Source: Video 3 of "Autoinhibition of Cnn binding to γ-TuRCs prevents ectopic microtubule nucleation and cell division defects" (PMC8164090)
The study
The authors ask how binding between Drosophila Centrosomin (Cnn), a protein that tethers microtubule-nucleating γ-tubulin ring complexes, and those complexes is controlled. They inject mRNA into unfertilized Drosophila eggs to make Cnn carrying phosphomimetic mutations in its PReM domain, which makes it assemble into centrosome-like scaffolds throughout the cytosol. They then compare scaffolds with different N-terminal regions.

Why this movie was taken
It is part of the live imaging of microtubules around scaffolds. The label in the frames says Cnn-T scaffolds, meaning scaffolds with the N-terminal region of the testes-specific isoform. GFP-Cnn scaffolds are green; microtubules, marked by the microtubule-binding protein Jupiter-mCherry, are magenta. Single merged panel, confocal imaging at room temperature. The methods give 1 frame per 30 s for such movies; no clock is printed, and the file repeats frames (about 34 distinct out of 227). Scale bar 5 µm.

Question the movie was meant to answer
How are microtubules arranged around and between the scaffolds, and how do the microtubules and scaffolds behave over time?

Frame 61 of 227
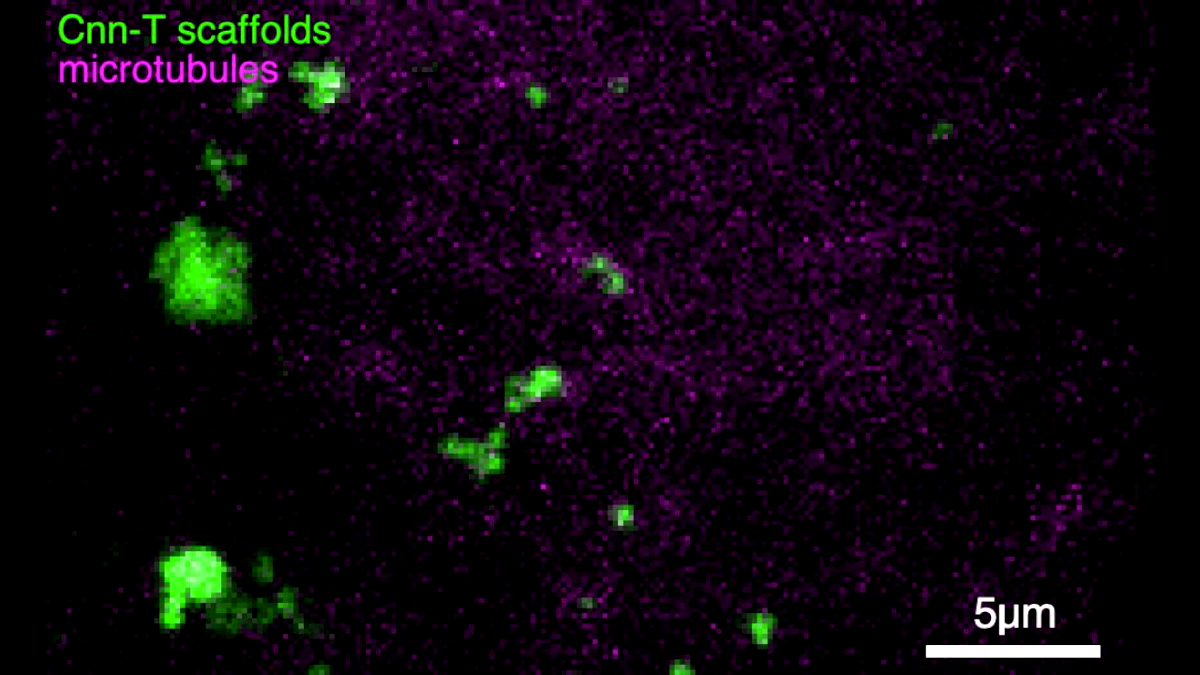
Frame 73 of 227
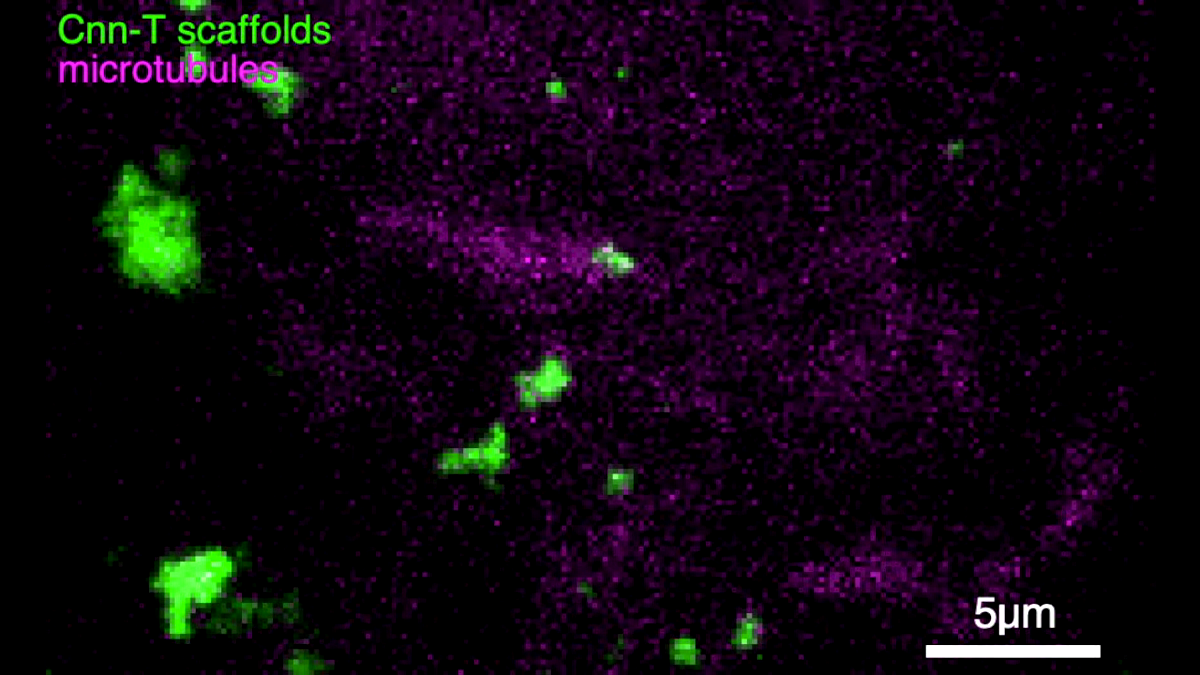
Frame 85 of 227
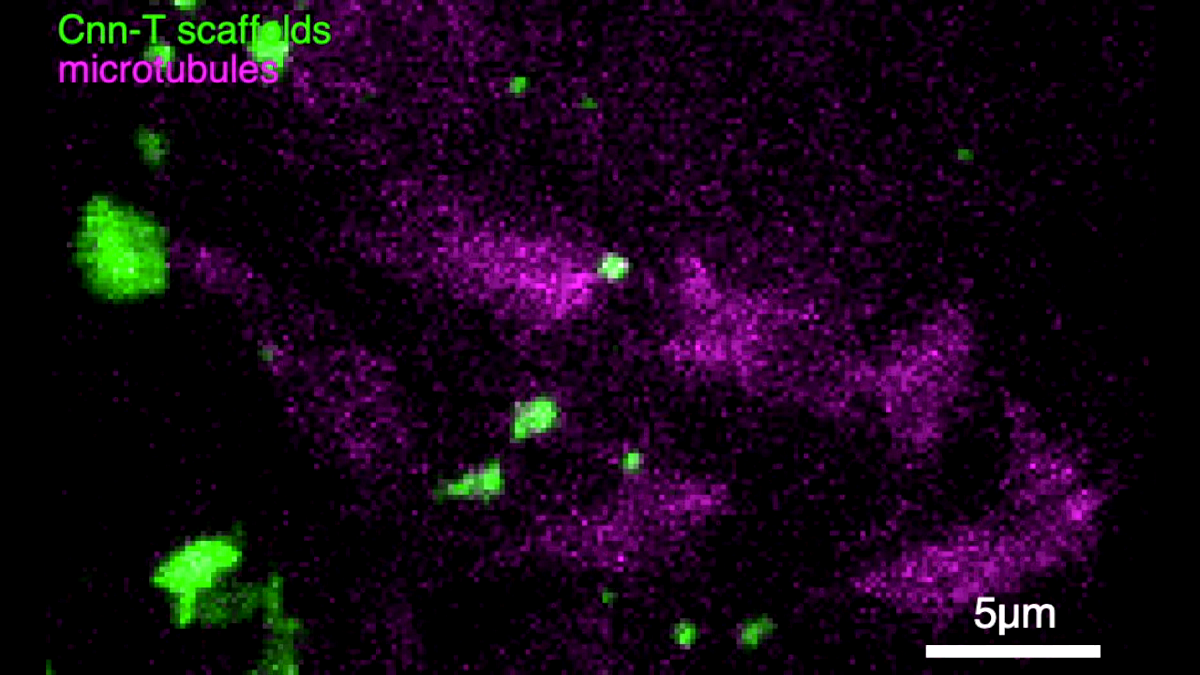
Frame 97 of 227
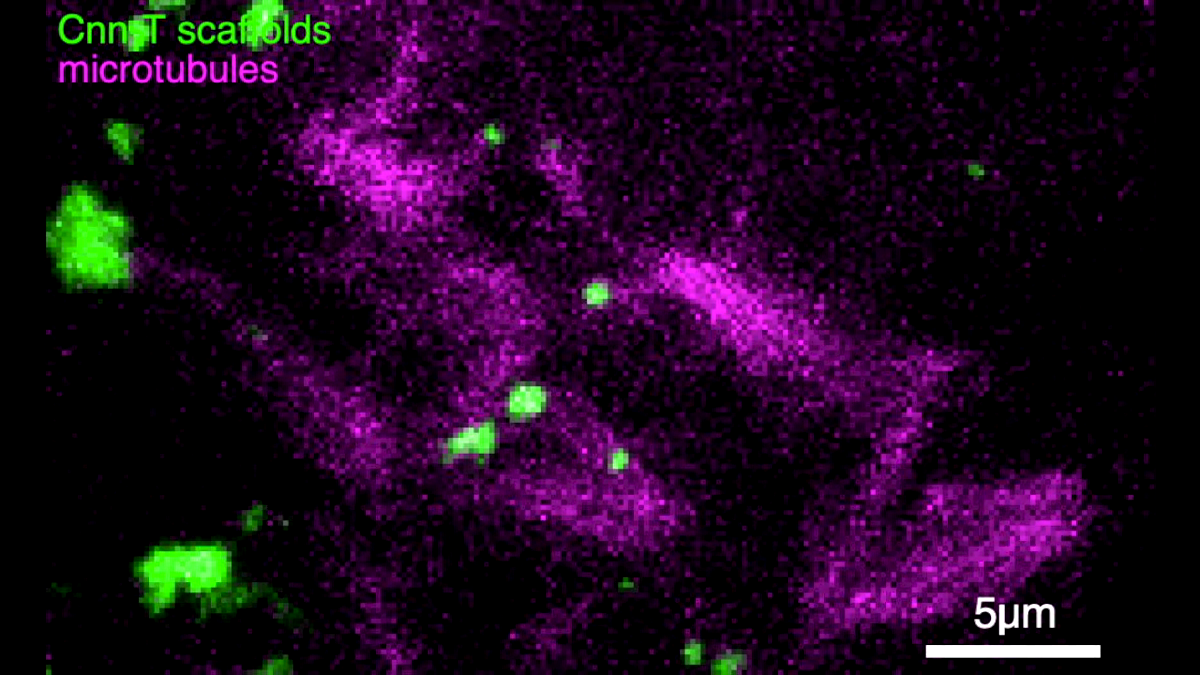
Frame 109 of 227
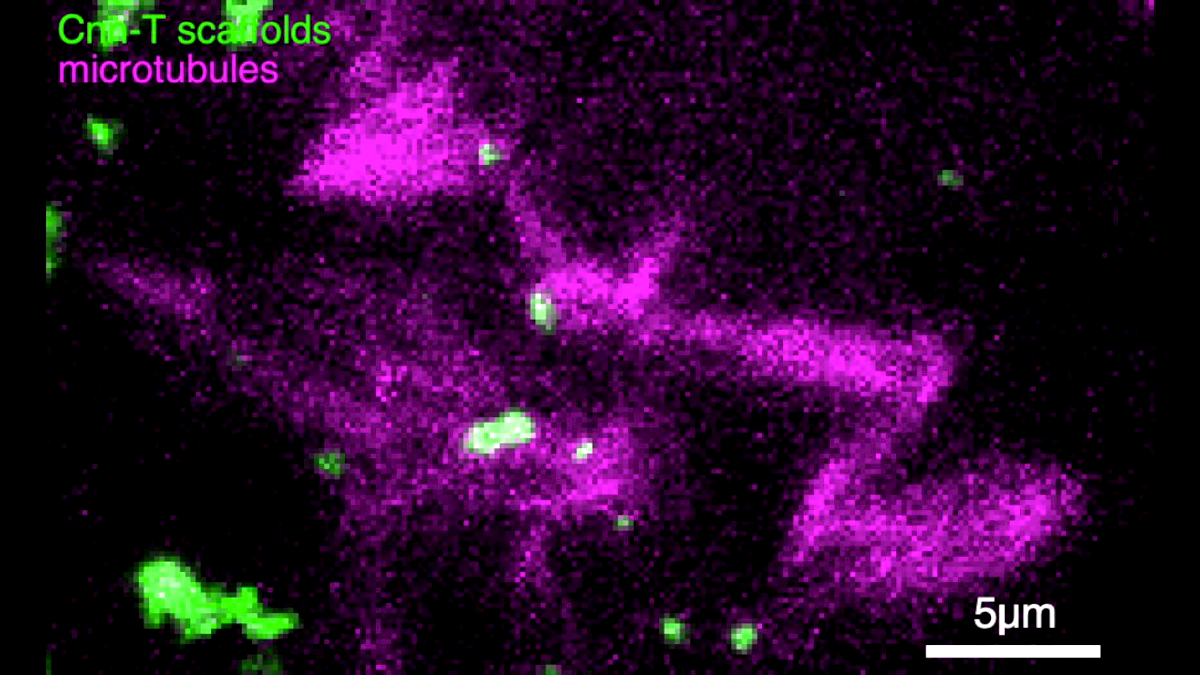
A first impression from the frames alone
Microtubules build up and disappear in one field-wide pulse of about 5–6 min while the scaffolds persist. Seen: Jupiter tracts are sparse until 61, appear at 73, are dense at 109–145, and have mostly gone by 205–217. Scaffold-associated tracts and the scaffold-free bundle rise and fade together within a few minutes, while the cluster keeps bright Cnn. Inference: scaffold-held γ-tubulin ring complexes, if present, are not enough for a sustained array. A cytoplasm-wide change in polymerization or bundling probably sets when arrays can exist, perhaps through kinase activity. The first extended tract at 73 already meets a scaffold, about 30 s before the broad rise, so scaffolds could also help trigger it locally.

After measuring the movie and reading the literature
Microtubules flare and fade while scaffolds persist
In one filmed fly egg seeded with artificial centrosome scaffolds, microtubule bundles at and near the scaffolds appeared, peaked and vanished within about five minutes while the scaffolds stayed, an event the authors themselves describe in the movie's caption.

What could not be tested comes first: no kinase or cyclin sensor, tubulin signal, z-stack or scaffold-free egg was filmed alongside this event, so its cause is open. There is 1 event in 1 egg.

An unfertilized fly egg is given artificial Cnn-T scaffolds, and the question is whether the microtubule arrays around them are steady. In this egg they were not. Across 19 distinct images, Jupiter signal outside scaffolds falls to 11.8, climbs to 48.3 and returns to 12.5, over about 5-5.5 min at the Methods' 30 s per frame. Tracts merge, straighten into spindle-like shapes, then shrink away. Scaffolds persist: their summed green stays between 2.9 and 4.0 M grey units and does not follow the pulse.

Several measurements cut against the first description, or against my own first reading. The upper right of the field does not respond, so 'field-wide' is too strong. Not everything fades together: the one merged scaffold cluster keeps Jupiter at 0.71 of its green after a peak of 1.08. Mean green on scaffolds rises 30% with the pulse, which may be compaction but leaves room for some focus change.

The start is ambiguous. Box averages put the scaffold-poor side no later than the scaffold side. Segmentation, though, finds that the only strict-threshold tract at frame 61, and the largest at 73, touch a scaffold, while a smaller scaffold-free tract is present in the same image at 73. A regional change in the cytoplasm remains my preferred inference (about 50%), with local triggering by scaffolds at about 20%. A kinase or cell-cycle driver is speculation.

Among the other four movies, 1 (V2) shows a similar but local transient and 3 show none; V1 and V4 keep scaffold arrays throughout. So 'scaffolds are not enough' cannot be said of Cnn-T scaffolds in general. The paper scores wide variation between eggs (Fig. 3 D) and strong recruitment of a ring-complex protein to Cnn-T scaffolds (Fig. 2), but has no time course in either figure.

The authors already report the event. The Video 3 legend describes 'synchronous formation and disappearance' of an array 'subsequently organized' by coalescing scaffolds. The text takes it as evidence of dynamic, motor-regulated microtubules, and the review history shows the discussion was shortened. The nearest outside lead I opened is that stabilised Cyclin B3 causes egg-wide ectopic microtubules; another paper describes a metaphase-like arrest of meiotic products in unfertilized eggs, so a running cycle cannot be assumed.

What is left is a measured time course and the Jupiter left on one cluster: a real event, in the source paper, with its cause untested.

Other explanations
1. Scaffolds trigger the array locally (about 20%). For: at the stricter threshold the only segment at frame 61 (1 of 1, 1.2 um2) and the largest at frame 73 (7.1 um2; the scaffold-free one is 2.6 um2) touch a scaffold. Against: the scaffold-free tract is 1.4 um or more away in the same image; the caption says the array is 'subsequently' organised by scaffolds. My first pass rejected this rival; the added test does not allow that.

2. Motor-driven gathering of existing microtubules without net polymer change (about 15%). For: zigzag-to-fusiform remodelling, scaffold coalescence. Against: background does not fall in step (upper right 11.5 to about 10-12), a weak test because black is clipped; disappearance is not readily explained.

3. Passage through the focal plane (about 12%). For: drift, no z data, on-scaffold green rising 30% with the pulse and slightly lower edge sharpness. Against: summed scaffold green does not follow the pulse (3.0, 3.15, 3.2 M at 61, 121, 217); an isolated scaffold beside the bundle stays visible; tracts change shape and merge.

4. Bleaching, display or light effects (about 3%). Explains slow decline, not a rise and fall; light-induced change untested, but 3 of 4 other movies show no pulse.

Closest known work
PMC8164090 (source, opened): same movie and event in the Video 3 legend; what is left is only the timing, the onset geometry and the Jupiter remaining on the scaffold cluster.

PMC11152073 (opened in part), nearest outside paper: non-degradable Cyclin B3 gives ectopic microtubule polymerisation throughout Drosophila eggs, dependent on APC/C. Same: cytoplasm state can permit microtubules away from normal sites. Differs: fixed eggs, genetic change, no scaffolds, no pulse in the passages read.

PMC9910410 (opened in part): free Cnn-containing asters in unfertilized parthenogenetic D. ananassae eggs; fixed. It notes that meiotic products of ordinary unfertilized eggs arrest in a metaphase-like state, which speaks against assuming running cycles.

PMC10911390 (opened in part): free asters in gnu explants, about positioning forces.

PMC10497398 (opened in part): refers back to artificial Cnn scaffolds.

PMC9156973 (not opened, abstract opening only): Polo at embryo centrosomes rises and falls while scaffold levels persist; an analogy.

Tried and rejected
Scaffold lead: tested twice. Boxes suggested no lead; segmentation puts the first and largest tract at a scaffold. Result: undecided.

Claim of steady scaffold green: withdrawn; mean green rises 30% with the pulse, summed green does not.

Mass balance of free and bundled Jupiter: not possible with black clipping and saturation.

Pre-pulse dip in scaffold-bound Jupiter (main 0.47 to 0.32; V2 scaffold 0.79 to 0.45, then about 0.7): not separated from bleaching, focus and merging, so not claimed. Several V2 'tracks' in a check are label text and were ignored.

Recurrence: untestable, at most one event per movie.

Ten searches were available and nine used; no other report of such a pulse, but they cover titles and abstracts of open papers only.

